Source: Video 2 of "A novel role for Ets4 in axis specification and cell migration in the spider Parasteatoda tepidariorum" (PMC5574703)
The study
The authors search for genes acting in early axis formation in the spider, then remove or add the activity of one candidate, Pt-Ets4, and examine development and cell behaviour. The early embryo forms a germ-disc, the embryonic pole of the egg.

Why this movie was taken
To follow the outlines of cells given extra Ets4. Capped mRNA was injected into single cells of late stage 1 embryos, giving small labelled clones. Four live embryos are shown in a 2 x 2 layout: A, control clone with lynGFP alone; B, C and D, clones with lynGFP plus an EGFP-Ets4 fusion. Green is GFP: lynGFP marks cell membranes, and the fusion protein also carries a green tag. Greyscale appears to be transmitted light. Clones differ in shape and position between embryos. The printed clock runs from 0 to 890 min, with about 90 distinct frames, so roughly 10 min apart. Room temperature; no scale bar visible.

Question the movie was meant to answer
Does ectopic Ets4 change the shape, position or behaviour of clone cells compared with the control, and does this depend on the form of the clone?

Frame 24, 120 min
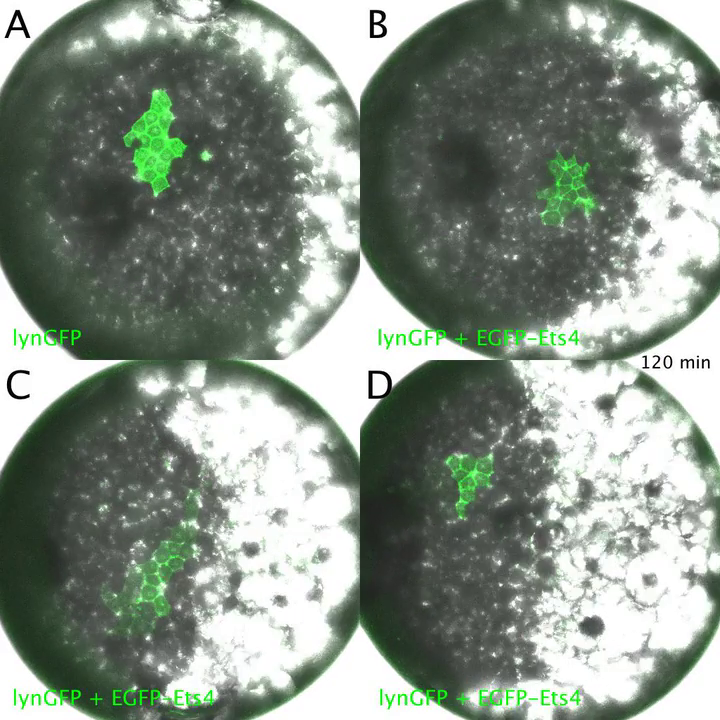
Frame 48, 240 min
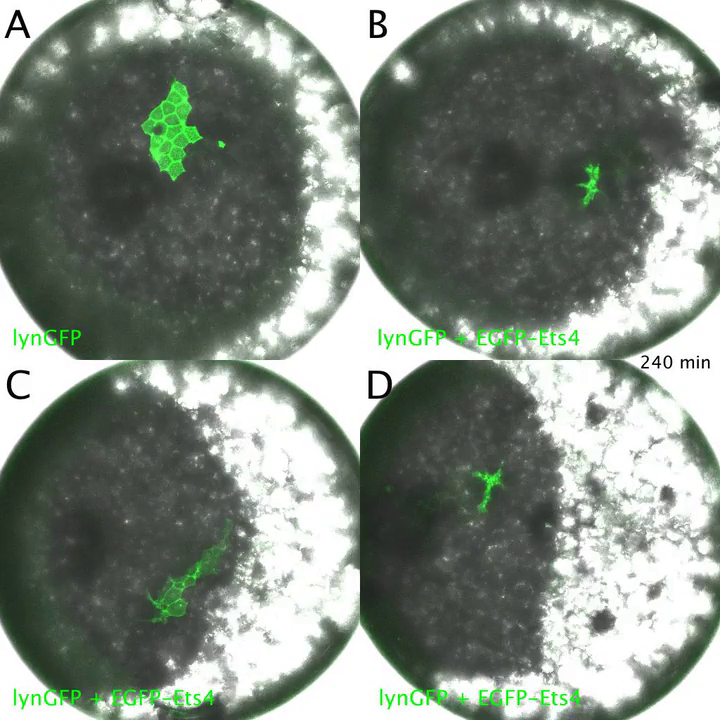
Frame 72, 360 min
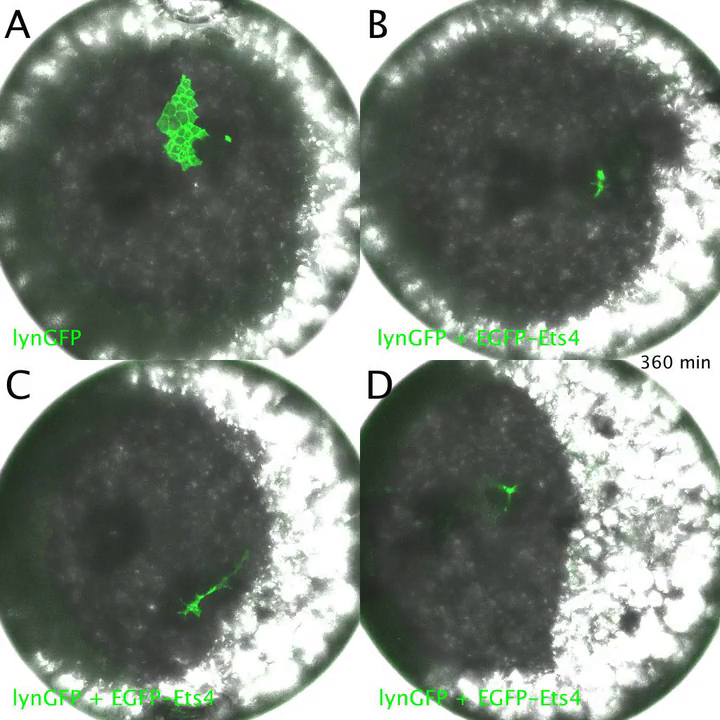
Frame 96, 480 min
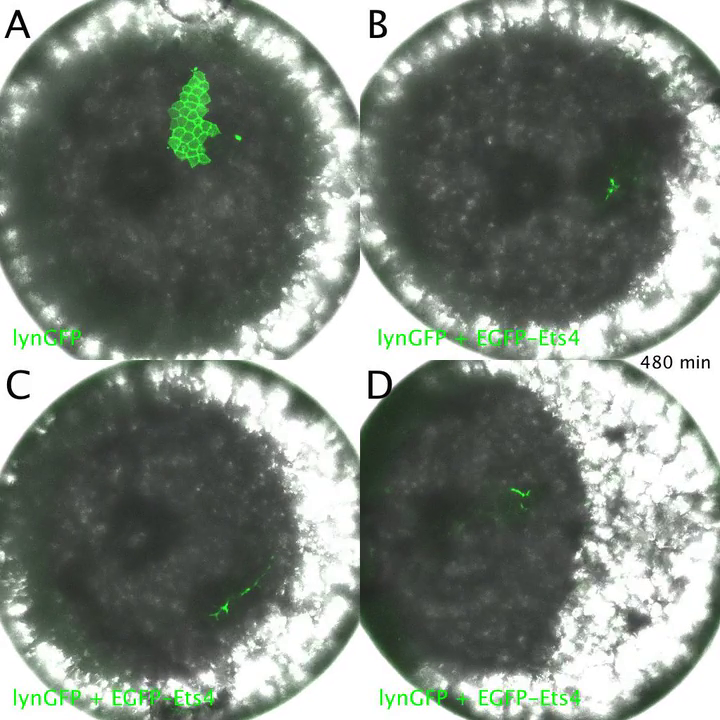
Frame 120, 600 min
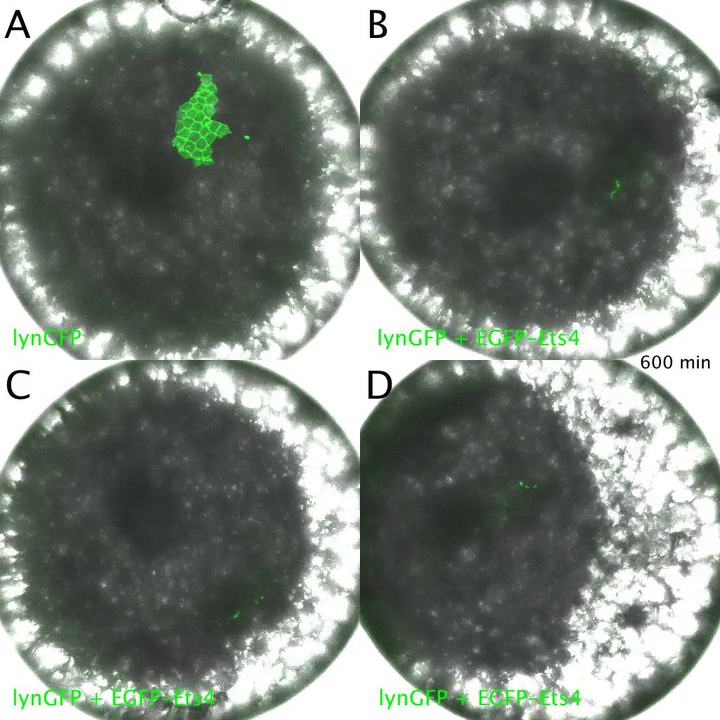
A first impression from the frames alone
Extra Ets4 alone seems enough to make ordinary germ-disc cells give up their outer surface. Seen: each Ets4 clone goes from open polygons to a spiky cluster, then thin lines, points and haze, while the control keeps bright polygons to the end. Patch, band and chain all end this way despite different positions. Inference: one transcription factor switches on apical constriction and delamination outside the disc centre, a cumulus-like behaviour. Depth is not resolved, and there is only one control clone.

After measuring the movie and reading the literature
Extra Ets4 makes spider surface cells sink inward
In 3 of 3 filmed groups of spider embryo cells given extra Ets4, the outer outlines shrank to points while the single control group kept its cells, which is the published main result of this same movie.

Untested first: no Ets4 unable to bind DNA, no myosin reporter, no death marker and no live depth sections exist in the material I opened. Cause and mechanism therefore rest on the comparison with controls.

Spider germ-disc cells normally form a surface sheet, beneath which a central group becomes the cumulus. Here small clones got extra Ets4. In 3 of 3 such clones the outlines went from polygons to spikes, lines and points, and in the single control they did not. Ets4 clones reach one tenth of their area at 220, 380 and 330 min (B, C, D) and about 1% by 600 min; the control stays at 63%. Fading alone does not explain this: a fade-tolerant area falls as far, and peak brightness rises clearly in two clones and weakly in C. Total signal does fall with area, however, so depth, scattering or decay must add to the late loss. The control's early 26% shrinkage shows that ordinary condensation contributes too.

This movie does not resolve depth or survival. With a nuclear label, 5 of 5 Ets4 clones disperse and 0 of 5 controls do so. The blur expected when cells sink, followed by sharp nuclei again, appears in 4 of 5; Video 4F stays sharp through stage 4 and is an exception. Spot counts recover in Video 3B but end lower in E, G and H of Video 4. The counter also falls in dividing controls, so whole-clone death is unlikely but loss of some cells is not excluded. One published fixed embryo in orthogonal view has the clone below the epithelium.

So the main interpretation stands for the clones counted: extra Ets4 leads to apical narrowing and inward departure. 'Cumulus-like' is too broad. Clones express hunchback and twist but not dpp, scatter, and make no functional cumulus; the normal primary thickening forms without Ets4. Active constriction is inferred from shape. The constructs figure shows only full-length EGFP-Ets4 and EGFP-NLS.

None of this is new. The legend of this movie states that Ets4-positive cells apically constrict and delaminate whatever the clone's shape, the abstract claims sufficiency, and Fig 5C-D prints its stills. In related spiders normal internalising cells are apically constricted bottle cells, and condensation of germ-disc cells in this species is described. What is left is a time course of three clones, whose different half-times (100, 240, 180 min) cannot be assigned to shape, dose or stage.

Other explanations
Bleaching or mRNA decay as sole cause: against, area falls in 3 of 3 by a fade-tolerant measure and peak brightness rises in 2 of 3 clearly, 1 weakly; the late loss of integrated signal does need depth, scatter or decay; 3% as sole cause. 
Focus or drift: outlines sharpen to lines before vanishing and surrounding texture stays visible; not measured separately; 2%. 
Death or outward shedding: no death marker. Against: Video 3B has 14 spots at 0 h, 5-6 while blurred, 14-16 at 35-47 h. For: in Video 4 the same counter gives fewer at the end than at the start in 3 of 4 Ets4 clones (E 8 to 6, G 16 to 8, H 31 to 10; F 14 to 13), and F shows irregular very bright blobs at frames 50-80. The counter also falls in control clones that are dividing (Video 3A 22 to 12), so it cannot exclude loss of some cells. Whole-clone death 3%; loss of some cells cannot be excluded. 
Ordinary condensation: explains only a fall like A's. 
Non-specific effect of overexpressed protein: lynGFP (1 clone) and EGFP-NLS (5 clones) exclude a GFP or injection effect, not an effect of any overexpressed transcription factor; 7%, reduced by selective hb/twi induction.

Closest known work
Nearest: PMC5574703 (opened), the source; same movie, same observation, same conclusion. Left as new: only an area-versus-time curve for these 3 clones. 
PMC4618530 (opened, passages): in Latrodectus and Cheiracanthium the normal cumulus internalises first and internalising cells are apically constricted bottle cells; same behaviour in its normal place, no Ets4. 
PMC4982120 (opened, passages): germ-disc cells of the same spider shrink nearly fourfold in surface area from late stage 2 to stage 4; explains the control's decrease. 
PMC6768484 (opened, passages): sea urchin mesenchyme with Ets1 as a regulator; no apical-constriction test. 
PMC9249322 (not opened, search opening only): Ets factors regulate Snail/ZEB in cancer cells.

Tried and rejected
Fading as sole cause; repeated frames (harmless pairs); saturation (14% of A's mask pixels at the start, at most 8% in Ets4 clones in the rows printed); condensation as sole cause. Whole-panel masks of C and D caught specks, so convex hulls were discarded and local tracking used. Spot counts are not cell numbers: they fall in dividing controls. My earlier statement that all nuclear-label Ets4 clones blur was wrong: a sharpness test run on request shows 4 of 5. Sharpness also drops slowly in crowded control clones (Video 4A 0.65 to 0.40), so only dip and recovery together with spread was used. Cumulus identity rejected on dpp and functional evidence.

